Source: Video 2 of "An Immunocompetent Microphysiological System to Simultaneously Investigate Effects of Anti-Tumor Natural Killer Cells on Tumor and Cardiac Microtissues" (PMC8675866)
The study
The authors culture human umbilical cord blood-derived natural killer (NK) cells together with 3D colorectal tumor microtissues (HCT116 line) and 3D cardiac microtissues (from human iPSCs) in one microfluidic chip, to test tumor killing and effects on healthy tissue. Microtissues sit in compartments along a channel with a medium reservoir at each end; tilting the chip drives the medium by gravity.

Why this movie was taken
To look at NK cells inside the chip. It is a single-panel live fluorescence view of one microtissue compartment. NK cells are labelled green with a Cytopainter cell proliferation dye; no other marker is stated for this movie. The text does not say which microtissue type, if any, is in this compartment, or whether the chip was tilted during filming. The legend gives a time of 35 s; the clock printed at top left reads about 1 min 15 s at the first frame and 1 min 46 s at the last (small print). Exposure 20 ms. Scale bar 200 µm.

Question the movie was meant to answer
How do the NK cells behave within a microtissue compartment of the chip over this short period?

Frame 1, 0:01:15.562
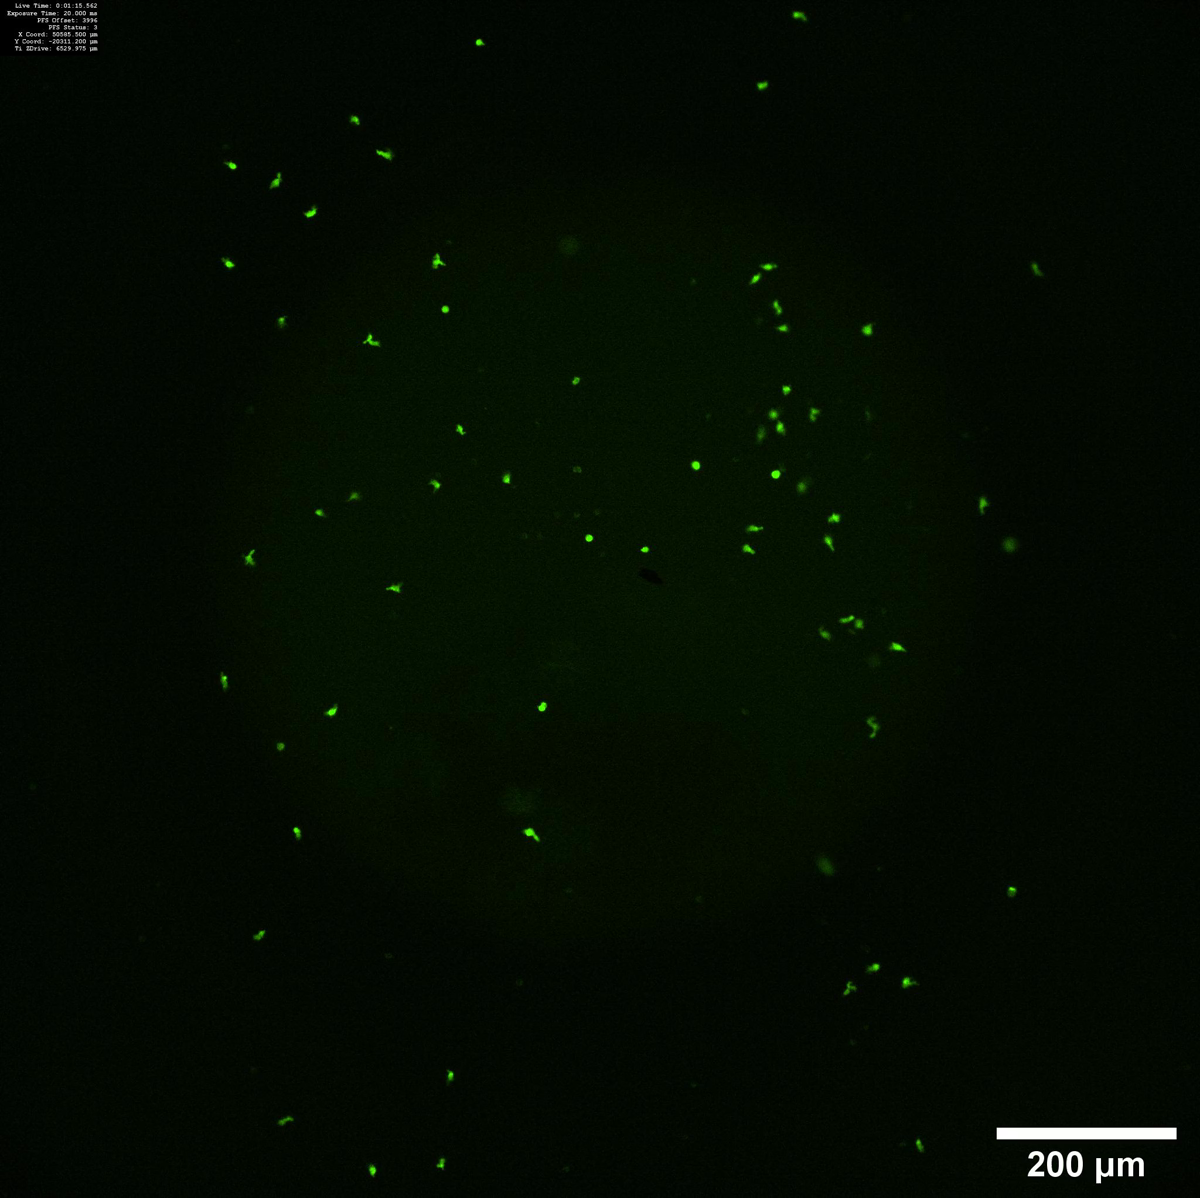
Natural killer cells patrol the microtissue compartment as single lymphocytes that search by touch. In other work they crawl in an amoeboid way: actin pushes out a leading edge while myosin contracts the rear. When activating receptor signals outweigh inhibitory ones, they form a synapse and deliver perforin and granzymes to the target [PMC3494098]. On this chip, gravity-driven medium can carry cells between tumor and cardiac microtissues, so their fate depends on both transport and crawling. The dye marks the whole cell body and so shows shape and position, not activation or killing.

At this moment about 60 NK cells lie dispersed, mostly singly, with a looser gathering along one side of the central region. Many are elongated, bent or forked, roughly 15–20 µm long, suggesting polarized, probably attached cells, while a few are smooth spheres about 10 µm across, perhaps resting, unattached or dying. Blurred cells sit at other heights. The faint central disc, about 830 µm wide, is probably the open compartment, which is 800 µm wide in a related chip [PMC6454105]. A dimmer patch some 350–400 µm wide in one half of it, with two NK cells on it or at its edge, could be an unlabelled microtissue, but nothing stains it.

The next half minute can separate crawling, with independent shape changes, from flow, which would sweep loose cells together. NK cells elsewhere average about 2–10 µm/min [PMC6650390], so crawling would cover only about 1–5 µm.

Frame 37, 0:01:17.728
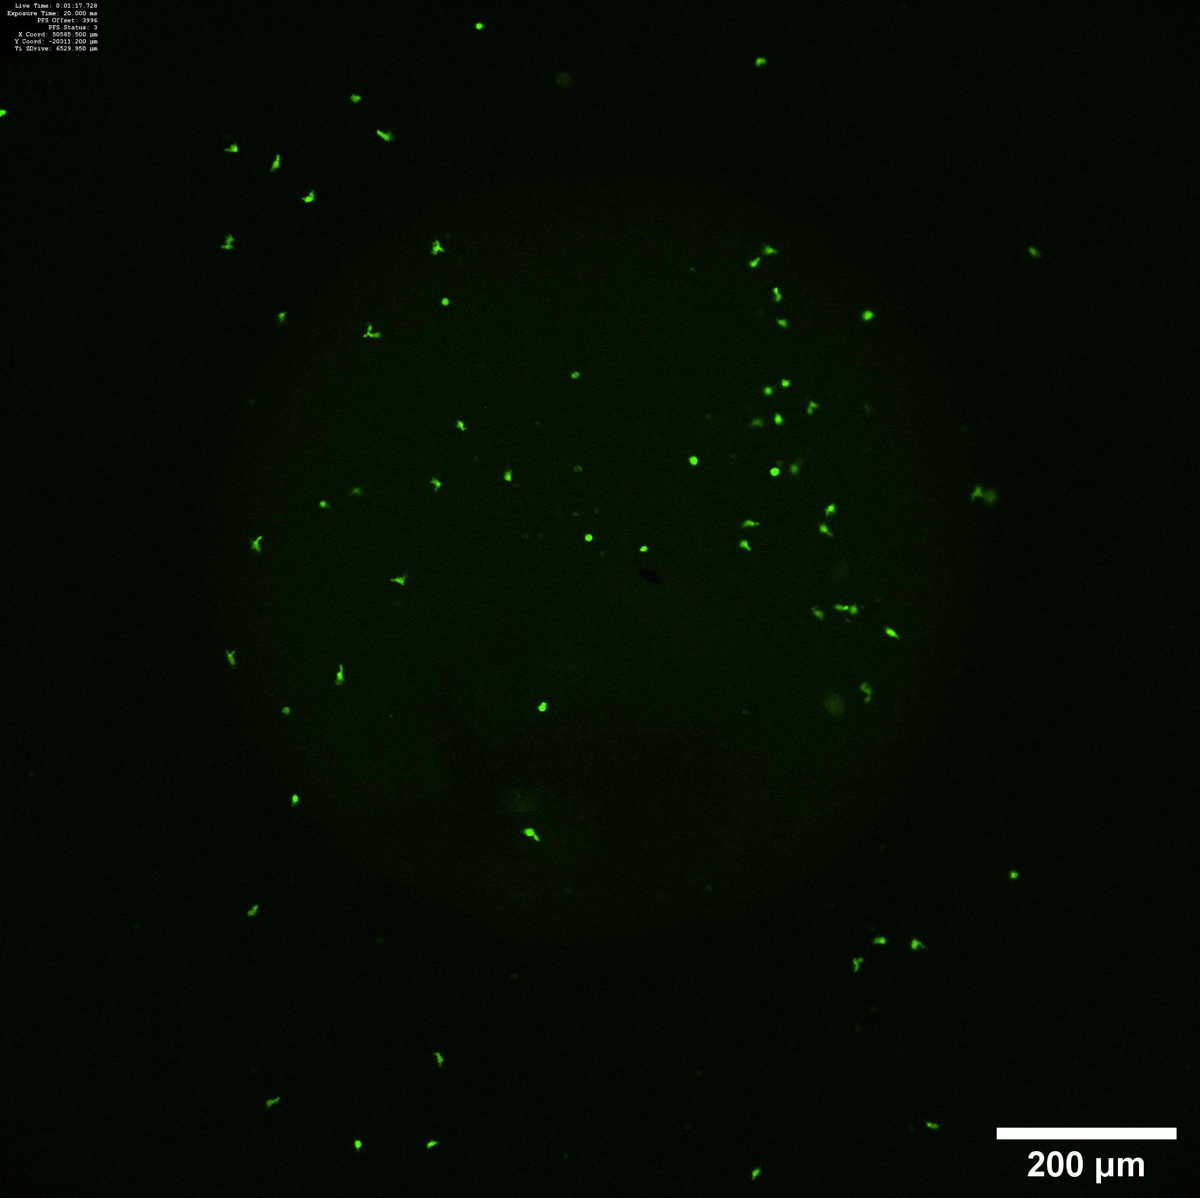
The medium is carrying the NK cells, far faster than they could crawl. Many drift about 10–40 µm the same way in about 2 s, roughly 5–20 µm/s, whereas NK cells in gels, tumors or lymph nodes average about 0.03–0.17 µm/s [PMC6650390]. Blurred cells at other heights reach about 85 µm/s, fitting laminar flow that is slow near a surface and faster away from it. A gravity-driven current is the likely source.

Several central cells barely move, which rules out whole-field drift; they may be adherent or in near-still medium. Upstream, cells veer apart to either side, then those flanking the central region swing inward. Between the two streams lies an area that no drifting NK cell enters, holding two cells that stay still and the dimmer patch. The flow is probably parting around an unlabelled microtissue there, though the compartment's geometry could also steer it.

Forked and bent cells travel too, so my earlier suggestion that they were probably attached fails for many; their shapes probably reflect polarity kept in suspension. Some change outline, but tumbling could explain this as well as active reshaping.

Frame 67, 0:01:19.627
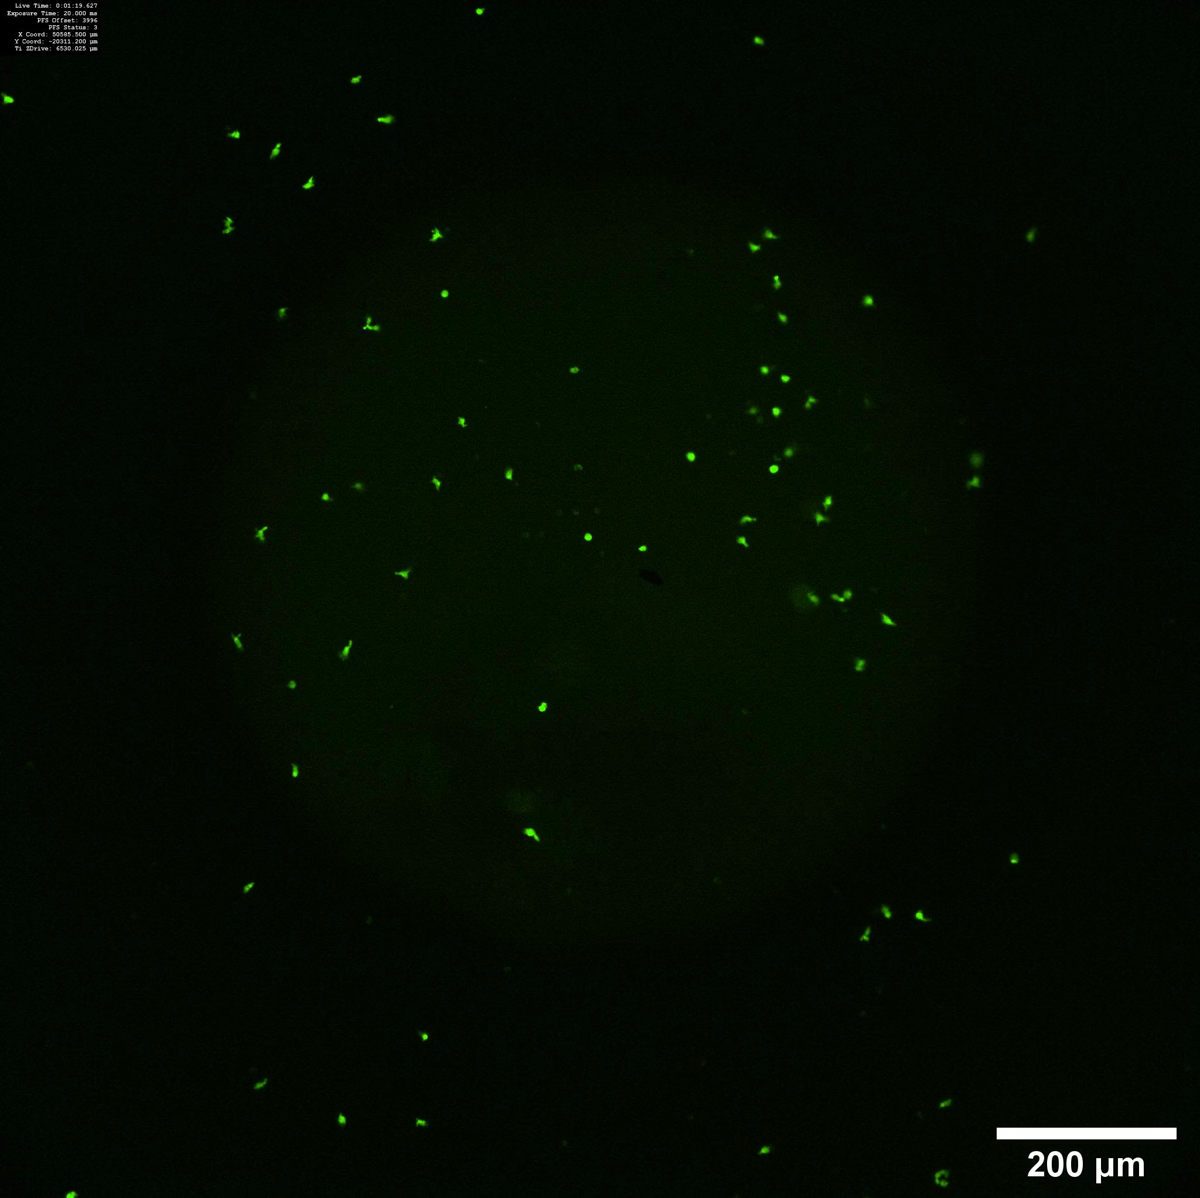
The gravity-driven current, as it probably is, keeps sorting the NK cells by where they sit in it. Over about 2 s, those upstream and along the flanks travel 20–35 µm, those nearer the centre only 5–10 µm, and the innermost hardly at all. Such a graded fall suggests that most slow central cells sit in sluggish medium, perhaps near a surface or an unseen microtissue, rather than gripping a substrate. Two cells on the upstream side of the central region are different: they hold position and orientation, so adhesion is plausible there, though local shelter would look similar.

Height matters too. A strongly blurred cell sweeps about 120 µm, passing slower cells without carrying them along. In a close pair on one flank, the blurrier cell pulls ahead, as expected across sheared layers of medium.

One curled cell becomes compact within about a second while drifting, and others swing their long axes. Tumbling explains this more readily than remodelling, so no crawling, contact or killing can be read here.

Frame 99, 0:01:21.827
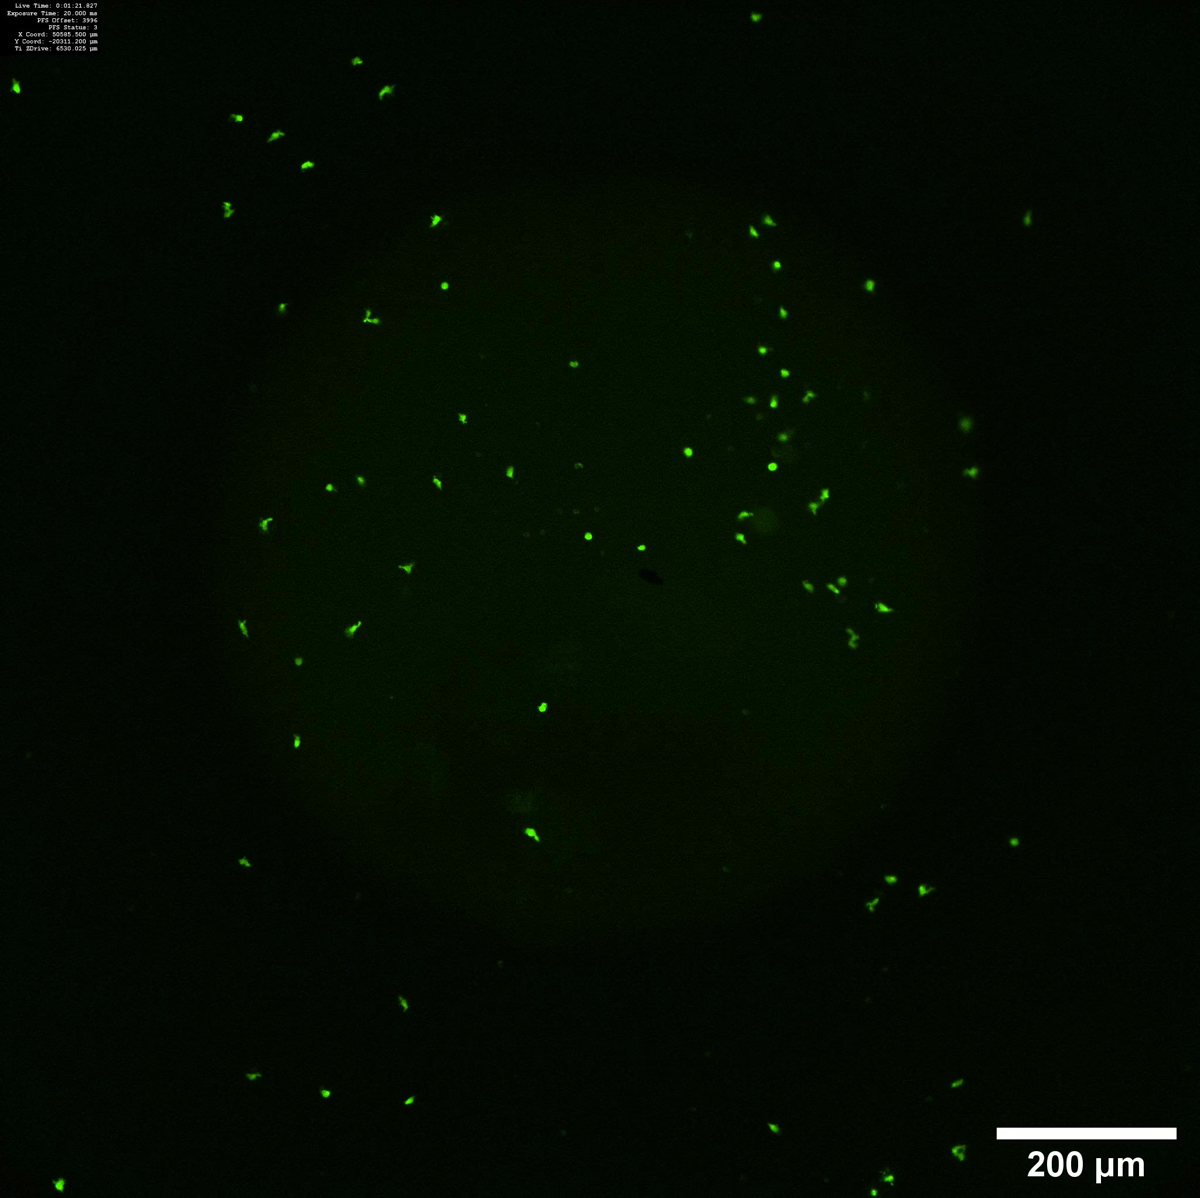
The current keeps transporting the NK cells, and it is layered over part of the central region rather than stopped throughout. A strongly blurred cell cuts inward about 100 µm in 2 s (near 49 µm/s, down from about 68), passing over or under sharper cells that move only 5–15 µm. Fast medium therefore lies above or below that slow layer, and any unseen microtissue cannot fill that path. The two flank cells at different heights also separate, the blurrier covering about 40 µm and its neighbour about 10.

Beyond the centre, drifting cells again make 15–30 µm, so the slow zone is local, as expected of a recess or the lee of an object. New cells enter upstream while others leave downstream, so residence here is brief for cells in the current.

The two upstream cells still keep place and orientation, consistent with adhesion. A compact flank cell opens into a bent shape within about half a second while drifting, again favouring tumbling over crawling.

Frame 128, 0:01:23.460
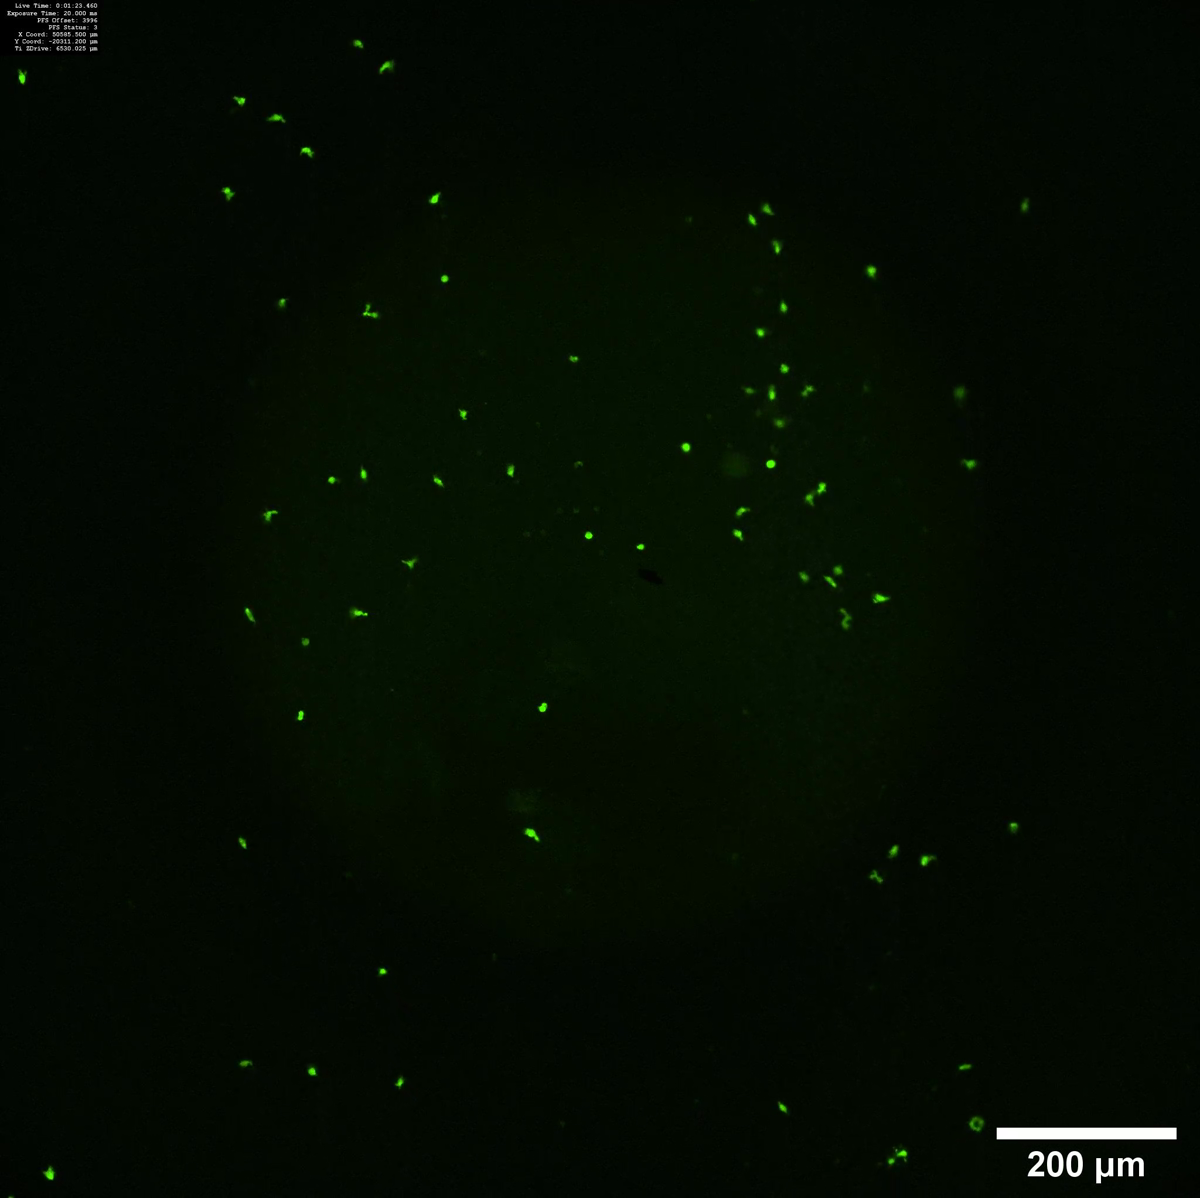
The medium carries the sharply focused NK cells at nearly unchanged speed, suggesting that the driving flow is steady over these seconds. The strongly blurred cell, however, slows to about 38 µm/s, covering about 68 µm in 1.8 s while sharper cells below or above it advance about 5 µm. The blurred flank cell keeps near 20 µm/s, so the first cell has probably entered a slower part of the medium rather than the whole current weakening. Upstream cells cover mostly 17–43 µm and central ones 0–7 µm.

At the downstream side of the slow zone, NK cells are picked up again: one moves about 25 µm while the round cell behind it moves about 8 µm, so their spacing stretches. The slow zone should therefore prolong the stay of some cells. At about 3 µm/s, crossing 800 µm would take over 4 minutes, against under a minute at 15 µm/s, probably giving more time to find a target if one is there.

The two upstream cells remain fixed. One drifting lobed cell now appears ring-shaped, probably a curled body seen from another angle. Two others close from about 22 to 13 µm apart, which differing flow speeds can explain without active pairing.

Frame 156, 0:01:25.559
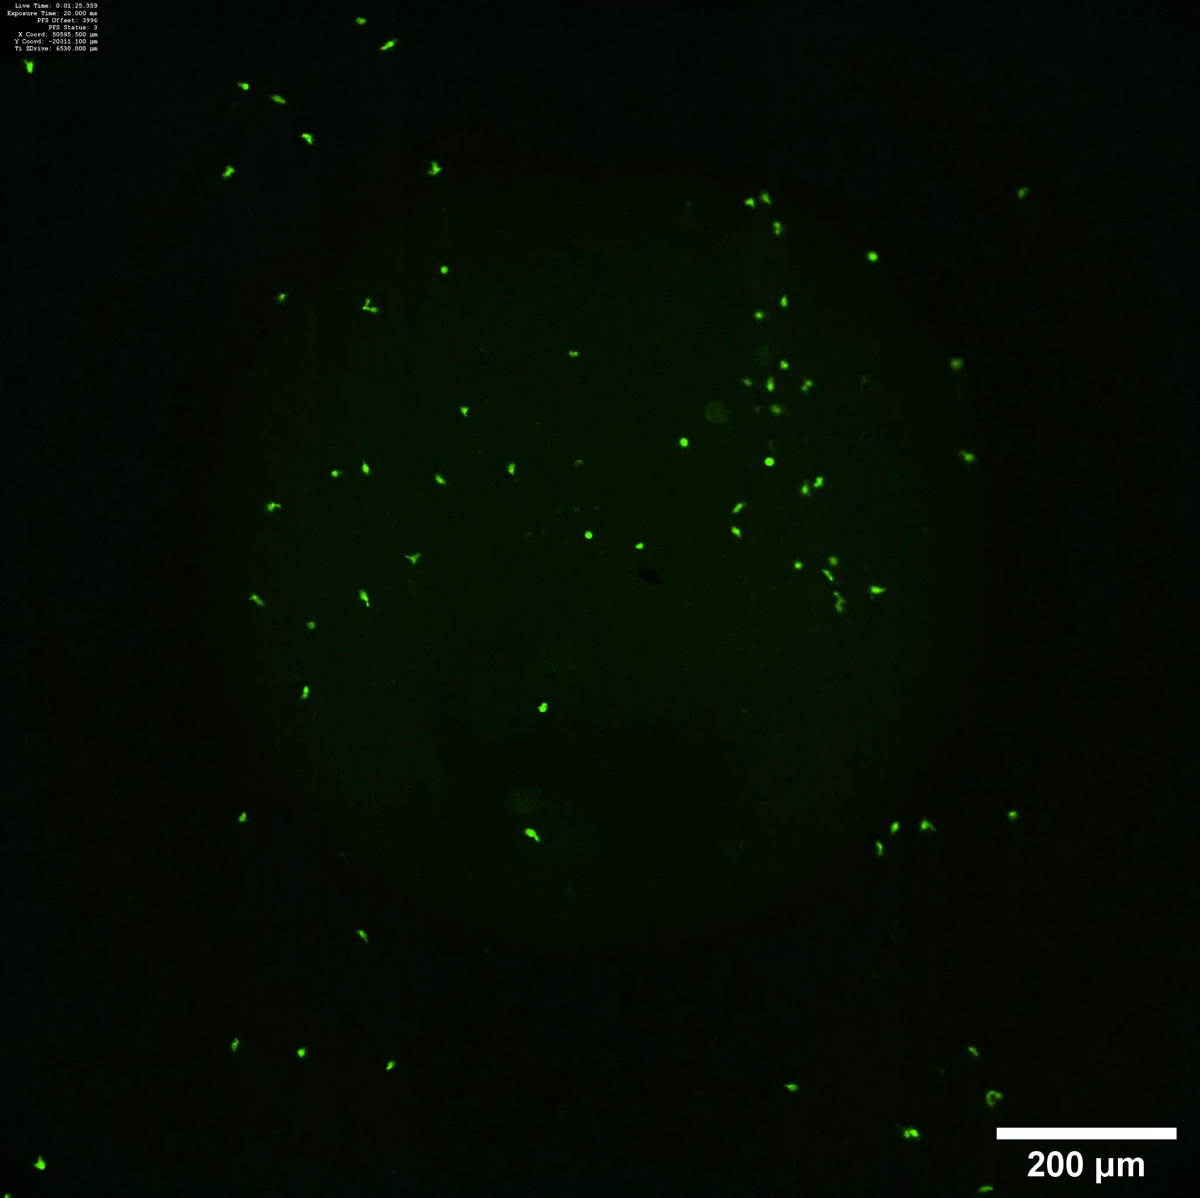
The current still carries the NK cells around and through a locally sheltered zone, with almost no flow at its middle. Across the central region, on both sides, advance over about 2 s falls gradually from 10–20 µm at the flanks to 3–7 µm and then to roughly 0.5–1.5 µm in the two innermost cells, one of them round. That smooth, two-sided gradient fits viscous shear around a recess or in the lee of a hidden object better than differences in cell behaviour, and a slight creep argues against firm attachment of the innermost cells.

The strongly blurred cell covers about 61 µm, near 35 µm/s, and the blurred flank cell about 33 µm, near 19 µm/s. Both change little from the last step, so the first cell stays in slower medium while the drive holds.

The two upstream cells remain fixed. The ring-shaped cell now opens into a C while drifting, supporting the curled-body reading, and another swings its long axis by nearly a quarter turn. Rotation still explains these outlines without invoking crawling.

